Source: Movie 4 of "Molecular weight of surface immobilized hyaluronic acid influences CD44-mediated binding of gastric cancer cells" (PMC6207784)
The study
The authors coat tissue culture polystyrene (TCPS) with poly-L-lysine (PLL) and then hyaluronic acid (HA) of 6.4, 752 or 1500 kDa, and test how two human gastric cancer cell lines, AGS and MKN45, behave on these surfaces. HA is a ligand of the cell-surface receptor CD44.

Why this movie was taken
It belongs to a set of ten live recordings, one per cell line and surface, used to measure single-cell motility. Here AGS cells are on PLL without HA, a control surface. One greyscale transmitted-light panel with no fluorescent marker; black side bars are padding. Methods: inverted microscope, 40X, 37 °C, 5% CO2, one image per minute for 60 min; cells were tracked in Fiji TrackMate. The file has about 122 distinct frames, more than that schedule gives, so the real interval and duration are unsure. No clock or scale bar is visible in the supplied frames; time since seeding is not stated.

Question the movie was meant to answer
How do individual AGS cells behave on a PLL surface without HA, and how much, if at all, do they move?

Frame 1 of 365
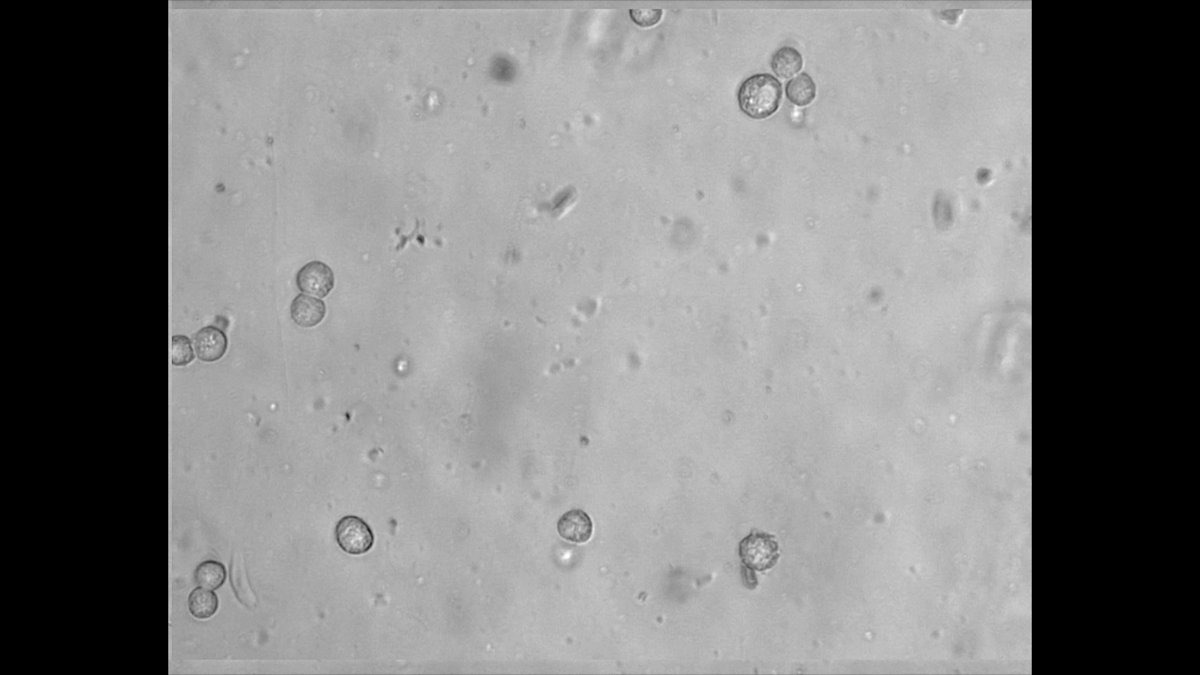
The AGS cells are rounded and show no clear spreading, as expected of epithelial cancer cells that have settled but not yet built broad adhesions. They sit as near-circular singles, touching pairs and one trio, with smooth outlines and granular interiors, and none shows a flat lamella or a leading edge. One single cell has a rough, knobbly margin, which could be blebs, short protrusions or stuck debris; a still image cannot separate these. The touching pairs may be recent divisions, incomplete dissociation or chance contacts.

Crawling normally requires actin to push the membrane forward, integrins to grip matrix ligands, and myosin to pull the rear along. PLL provides positive charge that holds the negatively charged cell surface, but it is not itself an integrin or CD44 ligand. Integrin grip would therefore probably depend on proteins adsorbed from the medium or secreted by the cells. With no HA on the coating, CD44 lacks its surface-bound ligand, so this film gives the baseline for judging HA's effect.

The test is whether these cells stay tethered and round, spread, or travel. Rounding alone does not reveal how firmly they are attached, or whether they are viable, and one frame cannot show motility.

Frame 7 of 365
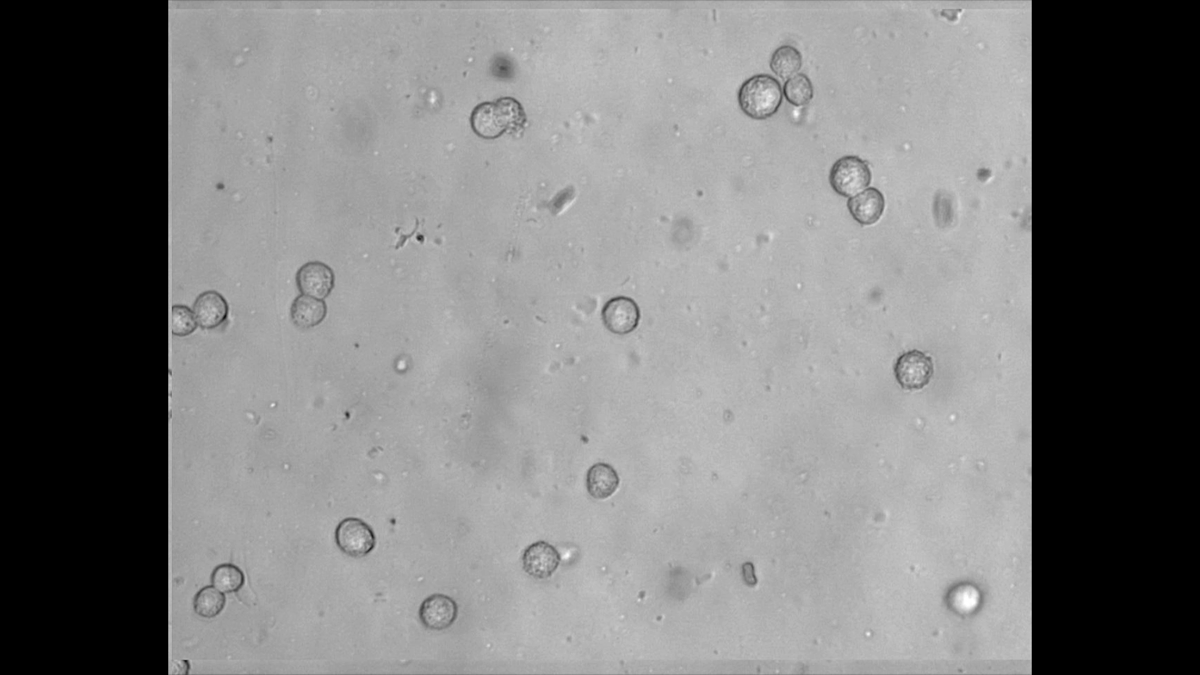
AGS cells are still arriving on the PLL and rearranging, most likely by sinking and drifting rather than crawling. Several round singles and pairs now occupy areas that were empty, and one blurred, bright cell probably lies above the focal plane, still in suspension. The newcomers show no lamella or polarised front, and so many appear well inside the field between two consecutive recorded images that settling from the medium fits better than crawling; an unrecorded pause before this image is another possibility. I should therefore correct my first note: not all of the population had settled.

Hold on the surface differs between cells. The trio, one touching pair and a nearby single stay put, as does much of the surface debris, which rules out a stage shift over this step. The pair at the edge of the field shifts by about one cell diameter, another pair pivots slightly, and the knobbly cell leaves its spot while the particle beside it remains. PLL's charge probably tethers some cells while others remain loose. With a change this large, newcomers cannot be reliably matched to departed cells, so tracks here could overstate motility.

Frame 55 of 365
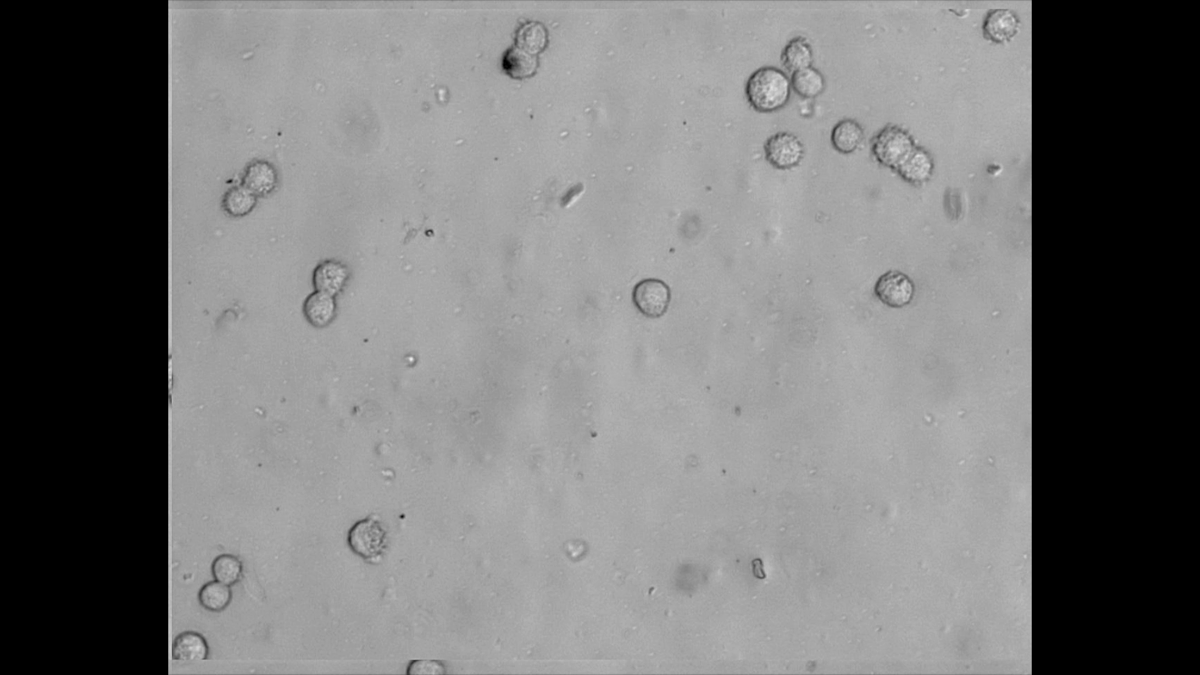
The loose AGS cells are being carried across the PLL rather than crawling. Four singles travel many cell diameters along nearly parallel paths, past neighbours that barely move, and none flattens or forms a lasting leading edge. A shared direction fits medium flow or convection along the surface, so sideways transport refines my earlier emphasis on sinking.

Attachment also looks reversible or weak. The left-edge pair holds for most of the interval, then is displaced in the same direction, as if its tethers gave way. The trio and lower-left pair remain, while the upper-right pair pivots without leaving. Another pair shifts onto a dark particle and turns beside it.

Several cells that were smooth, held and drifting alike, now have knobbly margins, including the lower single. This suggests an active actin cortex making blebs or short protrusions, perhaps early probing of the surface, though blebbing from stress remains possible. That activity is not yet producing visible spreading or traction.

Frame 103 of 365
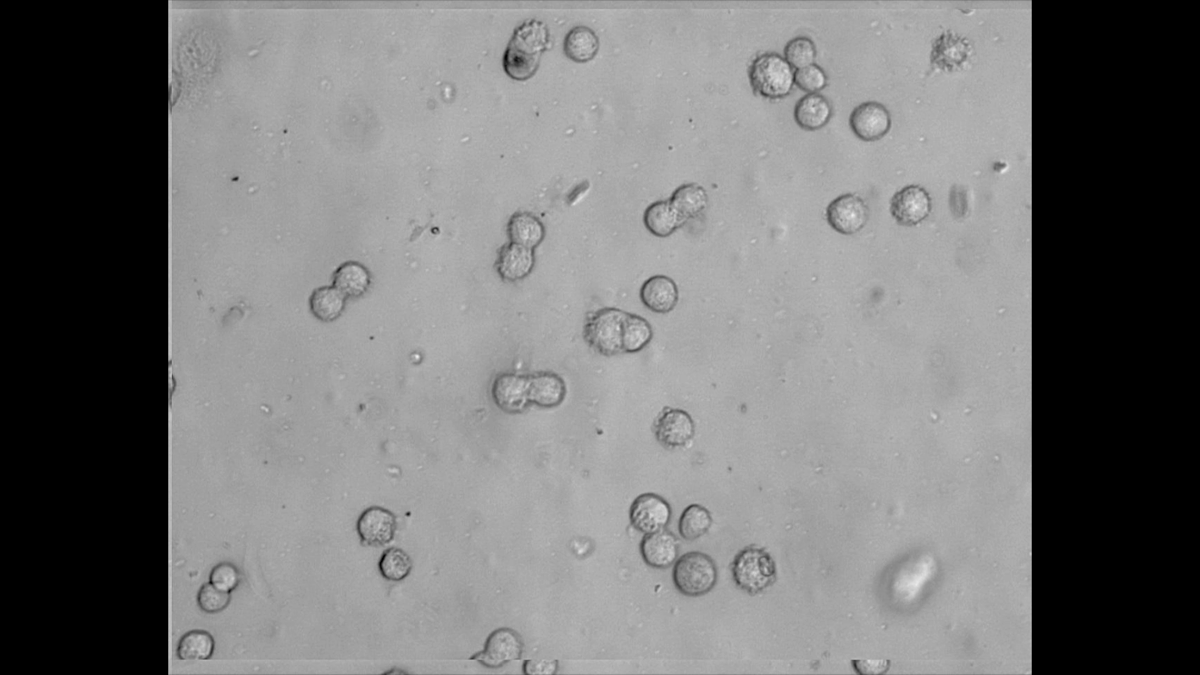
Flow is still bringing AGS cells across the PLL, and their hold on it looks stop-and-go. Singles and doublets enter along the lower edge and move the same way as the earlier drifters, so the cell count rises sharply without any visible division. The displaced left-edge pair drifts out of view. One single in the right half travels, stays almost still over several images, then moves again, probably because a few charge-based tethers catch and release it.

Contact with other cells may hold better. A knobbly single drifts up to the anchored trio, touches it and stays, making a quartet, while other drifters pass by. Several doublets also travel as units, so the bond between partners outlasts their grip on PLL. AGS cells are reported to lack functional E-cadherin, so another adhesion molecule or an unfinished division may join them.

Some freely moving cells are strongly knobbly, and the docked cell becomes smoother, which weakens my suggestion that roughness means surface probing. No cell spreads or polarises.

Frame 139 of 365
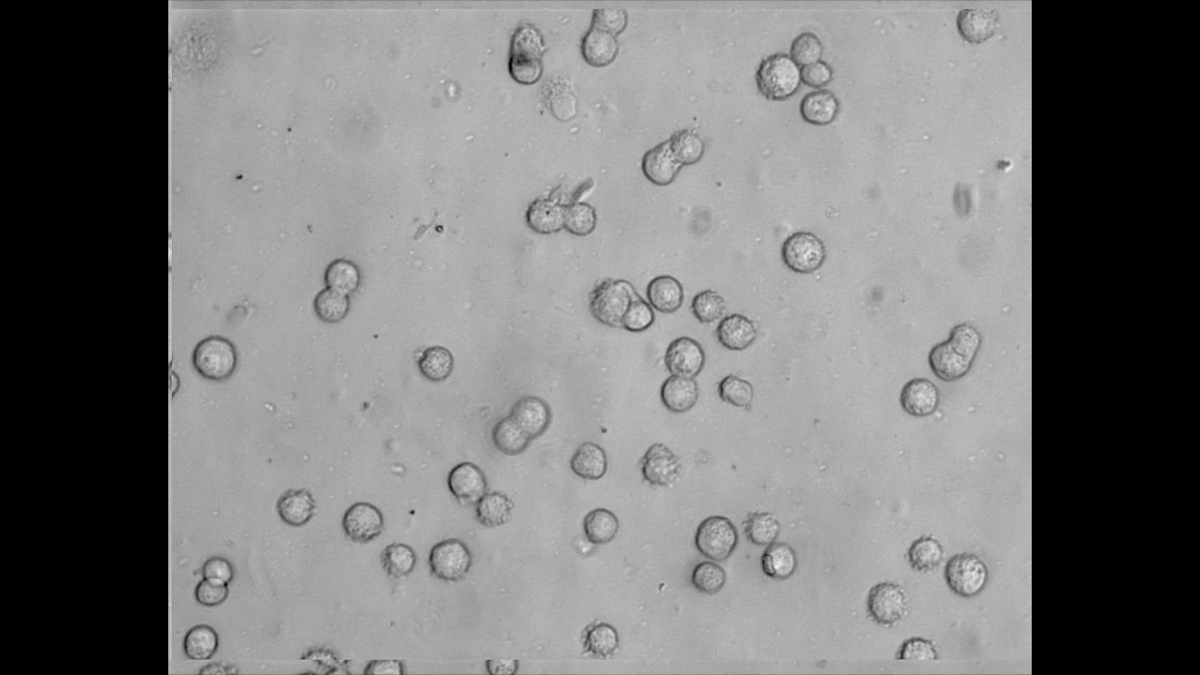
The flow keeps delivering AGS cells over the PLL, and some now lose momentum after arrival instead of passing straight through. Many new singles and doublets enter from the lower edge, yet I see no division that would explain the rise in number. In the centre, a travelling knobbly doublet comes up against the smooth single that has long held its place, and stops there; later singles gather beside them. Below, another smooth single slows and then holds, and a smaller cell reaches it and stays. This fits weak capture by the charged coating or by a neighbour, though slower local flow would look similar. Contact is no guarantee of capture: in the upper right, singles pass close to the anchored quartet and leave.

One travelling doublet carries a thin strand about a cell diameter long. It points ahead, then swings as the pair turns, so it is unlikely to be a trailing retraction fibre; it may be a membrane extension or attached debris. A pale, granular body near the top could be a cell ghost, but viability is unmeasured.

The cells remain round, so displacement still says little about active migration.

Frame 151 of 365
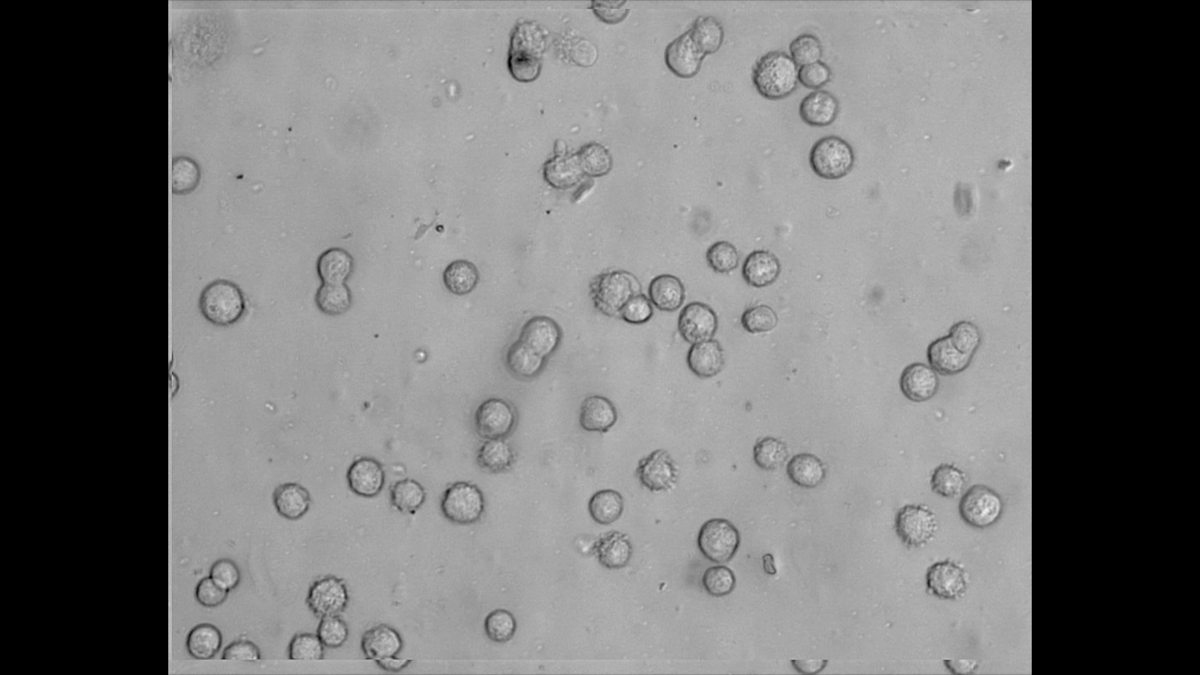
The captured AGS cells are now distinguishable from cells that merely sit in slow fluid. The smooth single that stopped earlier holds its place, its smaller partner only pivoting beside it, while a neighbouring pair is swept off by about two cell diameters. This makes local adhesion a better explanation than slower flow, my alternative in the last note. A knobbly single also holds while others pass, so a rough surface does not prevent capture. The quartet and lower-left pair stay anchored too.

The pale possible ghost gives a useful control: it drifts in nearly the same direction and distance as the strand-bearing doublet nearby. Passive transport therefore suffices for such movement, with no need for crawling. That doublet tumbles, swinging its strand from the leading to the trailing side.

Drifters differ in speed, probably through intermittent tethering or different heights in the flow. No cell spreads or polarises, so these displacements would inflate a motility measurement.

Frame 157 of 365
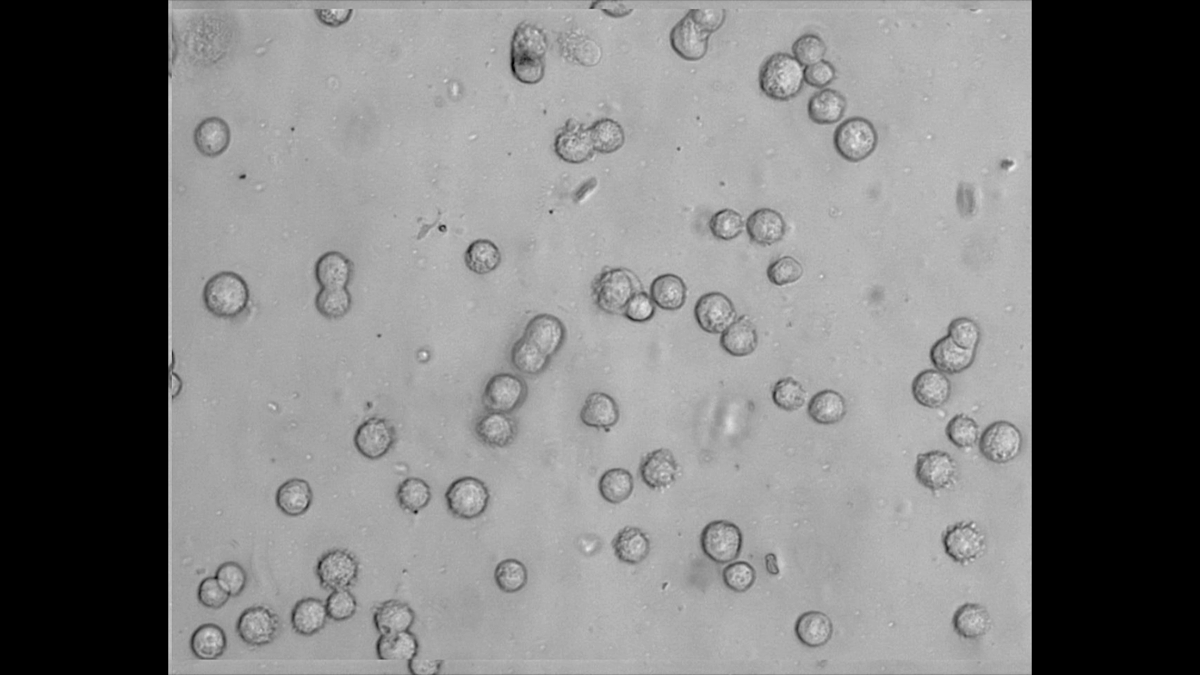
AGS cells are still carried in a shared direction over the PLL, and neighbouring cells now add to their capture. A travelling doublet comes up against a doublet that barely moves, making a short chain of four. This resembles the earlier quartet, but whether it is real binding or a brief collision will depend on whether the chain outlasts the flow.

The smooth held cell stays in place while its smaller partner swings partway around it at an unchanged distance. Probably the partner grips its neighbour, or is linked to it by an unfinished division, more firmly than it grips PLL. At the right, a single shifts slightly against the main drift while beside a nearly stationary pair, so local rotation or eddies can also move cells.

One single turns from smooth to knobbly as it drifts, either through cortical remodelling or because it rolled to show another side. A knobbly neighbour of the quiet cells stays fixed, so texture still does not predict grip. No cell flattens or polarises.

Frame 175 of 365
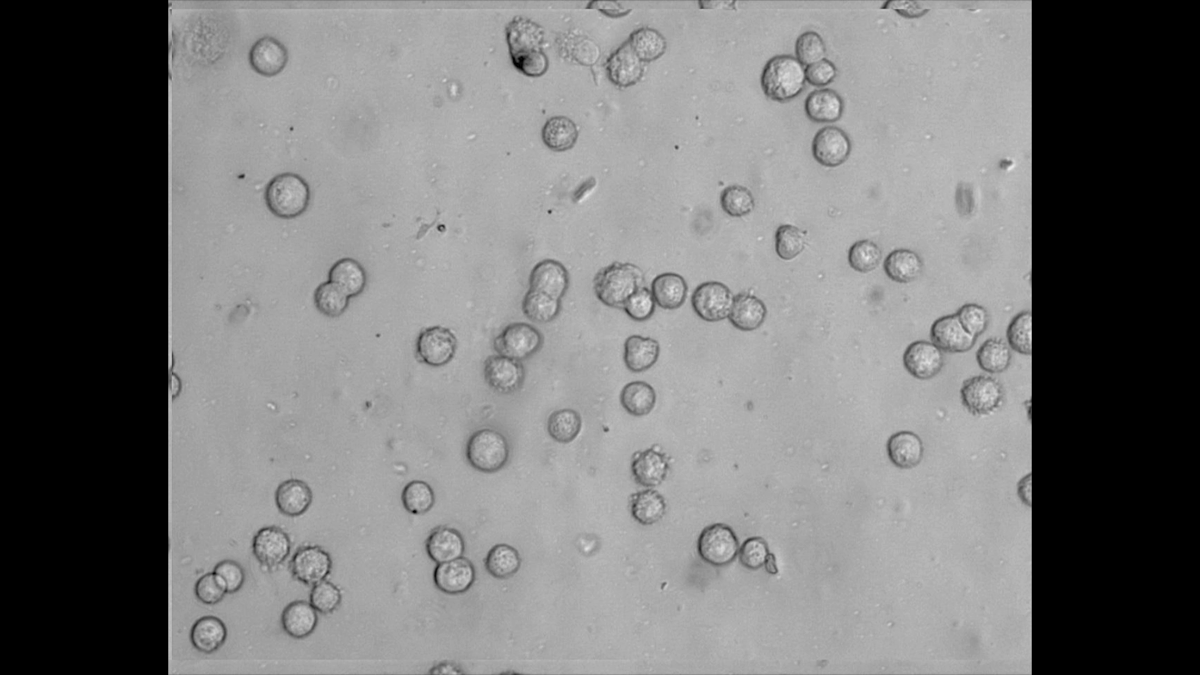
The AGS chain of four passes the test I set last time. Both doublets travel more than a cell diameter with their spacing almost unchanged, so cell-cell binding probably outlasts the slower doublet's hold on PLL, although shared flow alone could also carry them together. Contact is not always that strong: a single beside another travelling doublet gradually separates from it.

Held cells continue to intercept drifters. A knobbly single slows against a stationary knobbly cell, and another single reaches the lower end of the anchored quartet just as an earlier passer-by leaves the field, a replacement that could be mistaken for one cell shifting. The smooth held cell's partner swings further around it, up to a fixed particle.

The pale possible ghost now stays put, so holding position need not indicate active adhesion. A few drifters are bean-shaped or angular, but none shows a lamella or visible traction, and crawling remains undemonstrated.

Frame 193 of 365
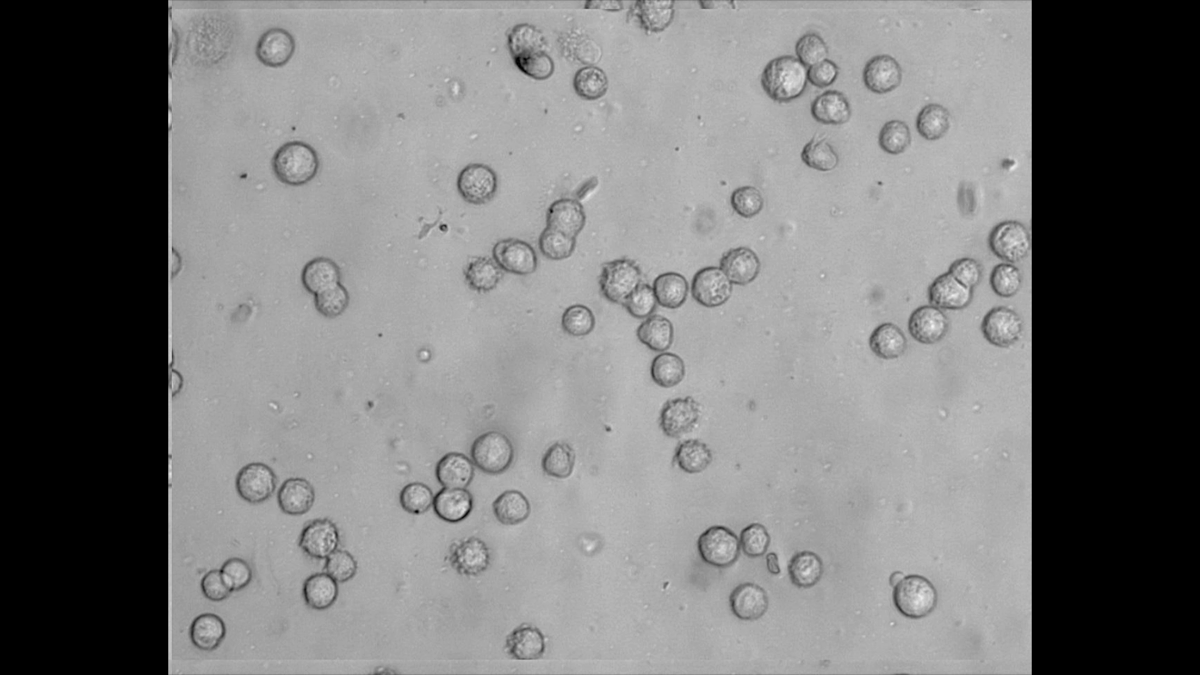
Held AGS cells now act as traps, building clusters by interception, not division or crawling. Below the central row of held cells, a bean-shaped single drifts up against the row's smallest member and stops, and the smooth single behind it stops too. The knobbly pair following them keeps drifting, so contact, not slack flow, best explains the arrest. A doublet likewise slows nearly to rest between two held singles.

The bonds behave like hinges. The outer cell of the central row swings upward around its stationary neighbour, and the travelling chain of four bends as its lower doublet turns, yet stays joined, which strengthens the case for cell-cell binding. Capture still isn't guaranteed: the single just below the upper-right quartet drifts away past it.

One drifter has fine hairs along one edge, possibly filopodia or attached debris, but no cell spreads or shows traction.

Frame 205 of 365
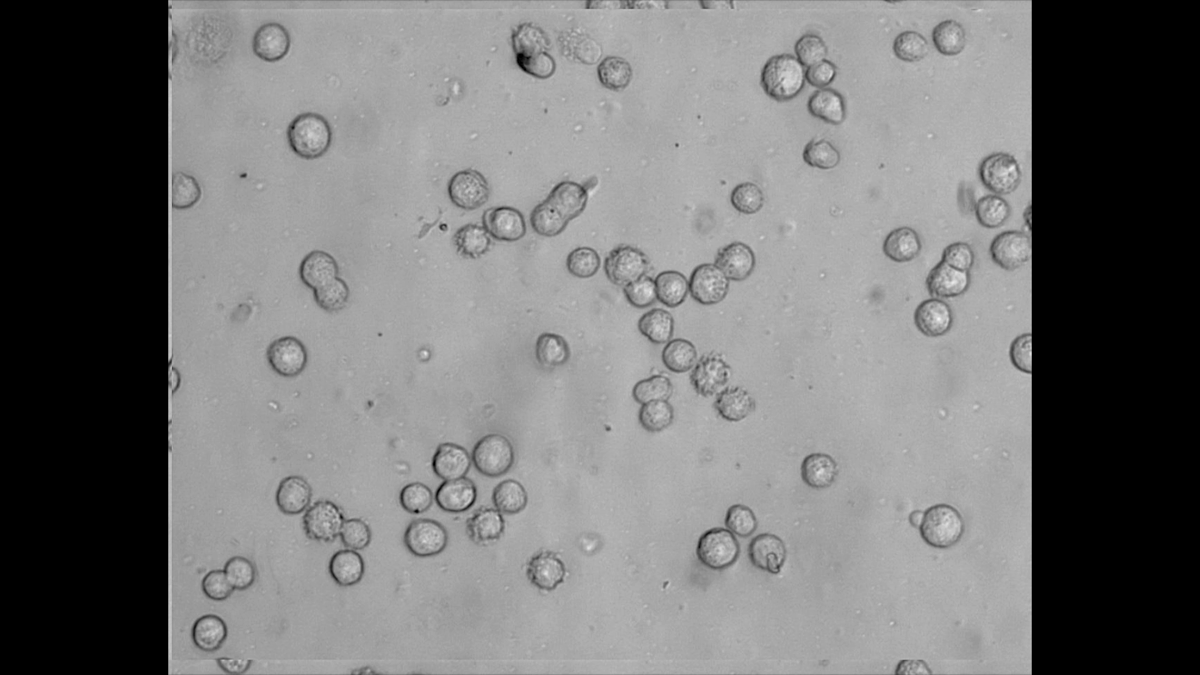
The clusters of held AGS cells keep growing as flow brings cells to them, and I see no division that would account for it. Beside the lower-left cluster, a knobbly single slows almost to rest once it reaches the edge, while a smooth one approaches behind it. Farther left, a drifting trio runs up against a held single, whose former neighbour has been carried away. The knobbly pair that was still drifting now touches the outer smooth cell of the central group, which has swung around its bean-shaped neighbour, another hinge-like bond.

Contact isn't the only brake. The cell with fine hairs stays just below the upper-right quartet with a visible gap, so PLL, perhaps helped by thin membrane tethers, may hold it directly.

A doublet appears below the central group without a visible approach; it probably sank from suspension, so delivery is not only sideways. No cell spreads or polarises, leaving crawling undemonstrated.

